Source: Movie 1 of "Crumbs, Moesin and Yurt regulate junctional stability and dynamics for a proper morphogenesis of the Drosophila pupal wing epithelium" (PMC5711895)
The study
The authors ask what the apical transmembrane protein Crumbs (Crb) and its partner proteins do in the Drosophila pupal wing, a single-layered epithelium whose cells rearrange into a hexagonal array before each one forms a hair. They remove the proteins by RNAi or in mutant clones and examine cell shape, junctions and the actin cytoskeleton.

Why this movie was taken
It is live imaging to follow cell-cell junctions over time with and without crb knockdown. Two panels are shown side by side: left, wild type (labelled wt); right, crb RNAi (labelled crb-RNAi). Both are pupal wing cells at 28-30 h after puparium formation, around the end of hexagonal packing. The grey signal is E-cad::GFP, which marks adherens junctions and so outlines the cells near their apical side. The printed clock runs from 00:00 to 10:00 min over 31 frames, or about 20 s per frame if evenly spaced. A scale bar is drawn in the right panel; its length is not stated for the movie.

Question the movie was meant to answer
How do the E-cad-labelled junctions and the cell outlines behave over several minutes in wild-type and crb-RNAi cells?

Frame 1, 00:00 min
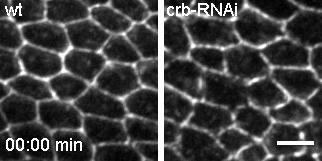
The pupal wing epithelium is a single sheet of cells held together by belts of adherens junctions, where E-cadherin on one cell binds E-cadherin on its neighbour and, through catenins, couples to cortical actin and myosin. Junction length and cell shape depend on the balance between this adhesion and cortical tension, and during hexagonal packing, junctions shrink, grow and exchange neighbours until the array is regular enough for each cell to build its hair. Crb sits in the apical membrane just above this belt and, in other epithelia, helps organise the apical cortex; the experiment asks whether the belt stays stable without it.

At the start, wild-type cells are nearly packed: E-cad::GFP forms continuous outlines, strongest at many vertices, around mostly five- and six-sided cells. The crb-RNAi cells still form a joined sheet, so adhesion is not lost outright, but their E-cadherin is patchier. Short, intense stretches alternate with borders so faint they almost vanish, and one bright bar lies beside a faint cell border rather than along it. Cell sizes also look more varied. The weak borders could reflect lost or redistributed E-cadherin, or junctions tilted out of the focal plane; a single frame cannot say whether they are changing.

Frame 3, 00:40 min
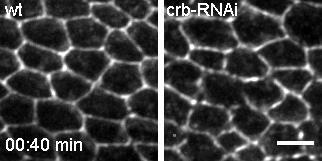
Both epithelia are mechanically active: within 40 s, cell outlines change while most neighbour contacts persist. In wild type, two neighbouring cells left of centre broaden as the cell above them flattens, and their E-cadherin belt stays continuous. Neighbours changing in opposite ways argues against simple drift. Fluctuating actomyosin tension, which drives such shape changes in other epithelia, is the probable cause, though myosin is not labelled here.

The crb-RNAi cells also deform: one right of centre expands as the cell above it becomes shallower, so losing Crb does not freeze the sheet. What differs is the belt. An intense E-cadherin bar is still present at 20 s but has broken into weaker spots by 40 s, whereas another persists while its border straightens. Nearby faint gaps remain. The E-cadherin patches therefore vary in stability; the bar may have dispersed, been internalised or tilted out of focus. No completed neighbour exchange is clear in either tissue.

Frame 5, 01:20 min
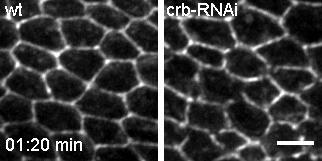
Both epithelia keep remodelling while adhesion holds the sheet together, but their junctional belts behave differently. The wild-type cells shift together, so most of their displacement is tissue or sample movement. Within that, a very short contact near the centre, where four cells come together, draws into a more compact E-cadherin focus. This is probably a contracting junction, and it could precede a neighbour exchange, but no new contact has opened. The surrounding belt remains continuous, and the bright patch on a nearby border persists.

In crb-RNAi, a lower-central cell broadens by about a third while its left neighbour barely changes, and E-cadherin along the lower-left edge of another small cell fades, leaving a broken outline. A second border also starts to fail: the one above the cell to the right of the small central cell was continuous at 00:40 and thins at its left-hand vertex by 01:20. Deformation is therefore accompanied by local loss of junctional E-cadherin, perhaps from poor cortical support or altered trafficking. Since the cells stay packed together, the gaps need not mean they have separated; the junctions may have tilted out of focus.

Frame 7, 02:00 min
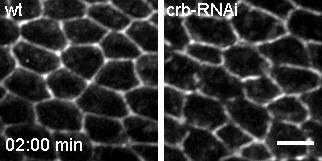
Junctions in the crb-RNAi epithelium keep deforming, and breaks in the belt open and close separately. The small lower cell that had a broken edge regains a nearly continuous E-cadherin outline by 01:40 and becomes angular by 02:00, while the cell to its upper left enlarges and the larger cell to its upper right loses its rounded lower edge. Recovery within 20 s is too fast for new E-cadherin synthesis. The junction more likely returned to focus or existing E-cadherin redistributed, so the earlier gap need not have been lasting loss of adhesion.

Elsewhere a clear gap has opened: the border above the cell to the right of the small central one no longer reaches its left-hand vertex at 02:00 and ends freely. A border between two left-hand cells is still a loose cluster of spots, and a central border is fragmented. The intense bar nearby survives but becomes kinked as the adjoining borders change angle. Uneven tension along a poorly supported cortex could explain this.

Wild-type cells also change shape, with two central cells becoming rounder, yet their belt stays continuous. Their compact four-cell meeting point still shows no new contact.

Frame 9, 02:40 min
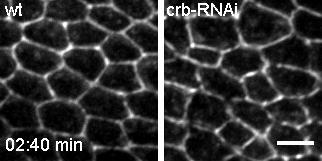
The crb-RNAi cells can rebuild parts of their adherens belt within tens of seconds while other parts stay open. The loose E-cadherin spots between two left-hand cells line up by 02:20 and form a straighter, more continuous border by 02:40. Such fast recovery suggests that existing E-cadherin gathers as the border tightens, although a tilted junction returning to focus could look the same. By contrast, the border to the right of the small central cell still ends short of its vertex, so gaps do not all close on the same schedule.

Neighbouring cells deform at the same time: the small cell beneath the intense bar becomes more angular, the lower-central cell shrinks by about a quarter, a small upper-left cell flattens, and a large upper cell expands within a smoother outline. The bar loses about a third of its length between 02:00 and 02:40 and ends as a shorter, sloping focus, probably as tension on its adjoining borders changes. E-cadherin remains weak around the central vertex, so repair is local and uneven.

Wild-type cells mostly shift together with smaller shape changes. Their belt stays continuous, and no lasting new contact opens at the four-cell meeting point.

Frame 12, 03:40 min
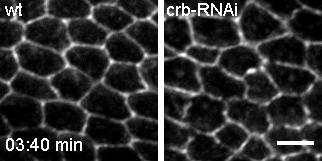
In the crb-RNAi epithelium, repair and disruption of the junctional belt run side by side. Around the weak central vertex, E-cadherin gathers along the border between the two cells beneath it, and by 03:40 the spots and gap have become a mostly connected, kinked line. The next border to the left does the opposite: its continuous E-cadherin line loses its upper connection by 03:20 and is left as a short, curved fragment. To the right of the small central cell, the detached border keeps its free end throughout, so that gap has now lasted well over a minute. The continuity of each border thus changes independently, which suggests local tension or E-cadherin clustering, although junction tilt could contribute.

The intense bar stays a compact focus, about half as long as at 02:00, while the small cell below it gains a notch in its left side. Its cortex probably contracts unevenly or buckles. The large upper cell narrows toward a triangle as its contact with the cell on its right shortens, bringing four cells close to a common point.

The wild-type epithelium also redistributes E-cadherin, since the bright patch near a left-central vertex weakens, but its belt stays unbroken. The four-cell meeting point still has no clearly resolved new contact.

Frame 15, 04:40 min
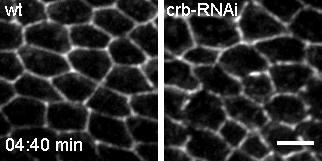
In the crb-RNAi epithelium one gap heals while others open. The border to the right of the small central cell, whose end had been free for about two minutes, begins to rejoin its vertex at 04:00 and is connected by 04:20. The gap was thus reversible even after minutes without detectable E-cadherin, as expected if the cells had stayed in contact. The E-cadherin focus above the small central cell rotates to lie flat and all but meets its right-hand vertex by 04:40, but it hardly lengthens and stays as intense, so it reorients with its border more than it disperses.

The small cell loses its notch, supporting transient buckling, and becomes shallower as the cell above broadens. Its lower border blurs into weak spots by 04:20, perhaps partly by tilting out of focus. A gap also opens at a left-hand vertex by 04:40, though the cells remain packed.

In wild type, the right-hand cell at the four-cell meeting point widens while the one below it shrinks. The borders on either side of that point align into a nearly straight, continuous line, suggesting shared tension, but no new contact resolves. Wild-type cells therefore deform too, without visibly breaking their belt.

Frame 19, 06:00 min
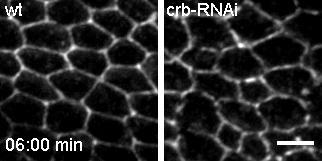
The crb-RNAi cells change how much border they share as well as where E-cadherin sits on it. At the foot of the lower-central cell, where four cells had nearly met, the short contact with the small cell beneath it lengthens from 05:00, and by 06:00 it is at least one and a half times as long. The lengthening stretch is faint at first, then fills in, as though the contact grew faster than E-cadherin could cover it.

The small central cell's blurred outline sharpens from 05:20, and its left border straightens. Its intense E-cadherin bar persists, and the bar nearly joins the left-hand vertex by 06:00. The gap farther left also closes under the larger cell by 05:40. Meanwhile the flattened cell to the upper left opens up and expands by about a quarter: its upper border thins at the left at 05:00 and has a clear gap by 05:20, and its right border fades by 05:40. E-cadherin concentrates at a nearby upper vertex, perhaps pulled there by tension, though a tilting apical surface could add to the fading.

In wild type, the cell below the four-cell point re-expands while the one above flattens, so its earlier shrinkage was a reversible fluctuation. The belt remains continuous, and no new contact resolves.

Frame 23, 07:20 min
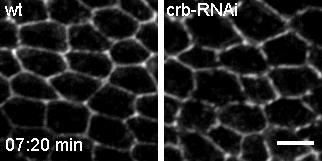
The crb-RNAi cells redistribute E-cadherin away from intense foci while their belt again breaks and mends border by border. The bar above the small central cell dims at 07:00 and by 07:20 has lengthened into a more even line that almost reaches the right-hand vertex; the bright upper vertex also fades. Probably these clusters disperse as tension on the adjoining borders changes. The same small cell loses its closed lower-left corner from 06:40, and the left border of the cell to its upper right becomes interrupted. The flattened upper-left cell only partly recovers: E-cadherin bridges its upper border weakly at 06:20–06:40, but the gap is back at 07:00, and its right border is reduced to a stub by 07:20.

The cell left of the small one expands as the large cell below it shrinks, with their shared border breaking into spots. Such reciprocal change suggests a shift in force balance, though tilting could contribute to the gaps. The contact at the foot of the lower-central cell lengthens further and is now a continuous line.

Wild-type cells also deform: one at the upper right becomes rounder and larger as the cell beneath it flattens slightly. Their belt stays continuous, and the four-cell point still shows no clear exchange.

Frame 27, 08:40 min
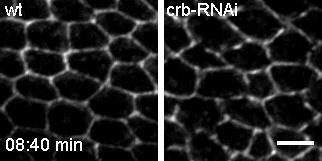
Junctional E-cadherin in the crb-RNAi epithelium keeps rearranging piecemeal as cells change shape. The intense bar above the small central cell joins the right-hand vertex by 08:20, while that cell's left border shortens to a stub hanging from its upper vertex. One side of a cell can thus regain a continuous belt as another loses it, favouring local control of tension or E-cadherin clustering; local tilt out of focus remains possible.

At the upper right, the contact between the large upper cell and its right-hand neighbour shrinks until four cells meet in a diffuse E-cadherin patch by 08:00, but no new contact opens. The cell left of the small one flattens and the large cell at its lower left expands, reversing their earlier exchange of area. Their spotted border partly consolidates, but a gap remains farther right. The flattened upper-left cell stays open at its upper-left edge, and by 08:40 the stretch of border just to its right breaks into fragments too.

Wild-type cells fluctuate too: the enlarged upper-right cell shrinks again, and E-cadherin intensifies along a short central border by 08:40, perhaps as that junction contracts. Their belt stays continuous, and the four-cell point still resolves no new contact.

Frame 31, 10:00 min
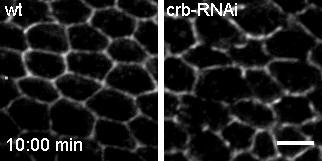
The crb-RNAi sheet ends still in flux, its cells packed together but several stretches of belt losing detectable E-cadherin. The cell left of the small central one deepens and becomes more domed, while their shared border stays a stub whose E-cadherin condenses into a bright focus by 09:40. The border beneath the expanding cell opens from 09:20 and is mostly faint spots by 10:00. Expansion probably stretches or tilts this border as E-cadherin clusters elsewhere. The intense bar meanwhile evens out into the line joining its right-hand vertex, and the fragments above the flattened cell remain detached. The border under the large upper cell bows into a smooth, brighter curve, so other junctions still gather E-cadherin; but from 09:40 that curve ends short of the upper-right four-cell point, which stays a diffuse patch with no new contact.

In wild type, the upper-right cell enlarges again, and the short central border brightens at 09:00, then fades without shortening, which argues against contraction. The belt stays traceable, though dimmer, and the four-cell point remains unresolved. Over ten minutes both tissues fluctuate and dim alike, but visible breaking and mending belong mainly to crb-RNAi, which suggests Crb helps keep the E-cadherin belt unbroken. In the fly amnioserosa, Crb unable to bind its FERM partners likewise leaves E-cadherin fragmented and clustered, with overactive actomyosin (PMC4718732).

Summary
The pupal wing epithelium is held together by a belt of E-cadherin adherens junctions, whose shape reflects the balance of adhesion, cortical tension and pressure between neighbours. Wild-type cells kept an essentially continuous belt from 00:00 to 10:00 while their outlines and areas fluctuated. One cell below the central four-cell point shrank by 04:40 and re-expanded by 06:00.

The crb-RNAi cells stayed packed, but their belt was interrupted from the start and was repeatedly lost and restored border by border. In any frame about one border in six had a deep dip in E-cadherin, against about one in thirty-five in wild type. The border right of the small central cell thinned at 01:20, ended freely from about 02:00 and rejoined by 04:20. Loose spots between two left-hand cells joined into a line by 02:40. An intense central bar shortened by about half between 02:00 and 03:00, stayed compact, and faded and evened out after 06:40. The flattened upper-left cell had a clear gap from 05:20, was weakly bridged at 06:20–06:40, and was open again from 07:00. By 10:00 several borders were stubs or faint spots. Contacts also changed length: one at the foot of the lower-central cell roughly doubled by 07:00 and shortened again, and one at the upper right shrank to a four-cell point by 08:00. No neighbour exchange clearly completed in either tissue. Uneven tension and E-cadherin clustering probably contribute, since Crb is thought to support the apical cortex.

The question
The movie answers partly. Wild-type junctions deform but remain connected (compare 00:00, 03:40, 07:20 and 10:00). In crb-RNAi, E-cadherin gathers on, disappears from and returns to borders within tens of seconds to minutes (02:00, 03:40, 04:20, 07:20, 10:00), and cell sizes look somewhat more varied. So Crb knockdown makes the belt less continuous and less stable, without visibly separating the cells. Away from the gaps, E-cadherin along a border is no more uneven than in wild type.

The movie does not show why. A gap could be lost E-cadherin or a junction tilted out of focus, and neither actomyosin nor the plasma membrane is labelled. One region per genotype gives no measure of variability. The signal dims in both panels, which limits intensity comparisons, but gaps were present in crb-RNAi before any dimming. In the amnioserosa, Crb that cannot bind its FERM partners gives fragmented, clustered E-cadherin and overactive actomyosin (PMC4718732), so excess contractility is a plausible cause. In the companion movie, cells lacking Moesin are constricted without obvious gaps, so constriction alone may not break the belt.

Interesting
1. In crb-RNAi, the border right of the small central cell lost its vertex connection for about two minutes, then regained it and became brighter than before (02:00–05:20). The membranes may have stayed in contact while E-cadherin left and returned. I am fairly sure of the gap but unsure of its cause. Image E-cadherin with a membrane marker and a myosin light-chain reporter, and inhibit Rho kinase.

2. Borders of the same crb-RNAi cell break and mend independently, sometimes as neighbours exchange area (06:40–08:40). Control may be local to each junction. I am moderately sure, because tilt could mimic gaps. Z-stacks with a membrane marker would separate tilt from loss, and FRAP or blocking dynamin would test turnover.

3. Four-cell points stall in both tissues: the wild-type one persists for ten minutes, and a crb-RNAi contact shrinks to a diffuse four-cell patch by 08:00, without a clear new contact. They may be stalled exchanges, or very short junctions below resolution; in the fly notum, exchanges are often reversible (PMC5703647). I am moderately sure that they persist but unsure what they are. Longer, higher-resolution imaging and laser cuts of adjoining borders would test whether balanced tension holds them.

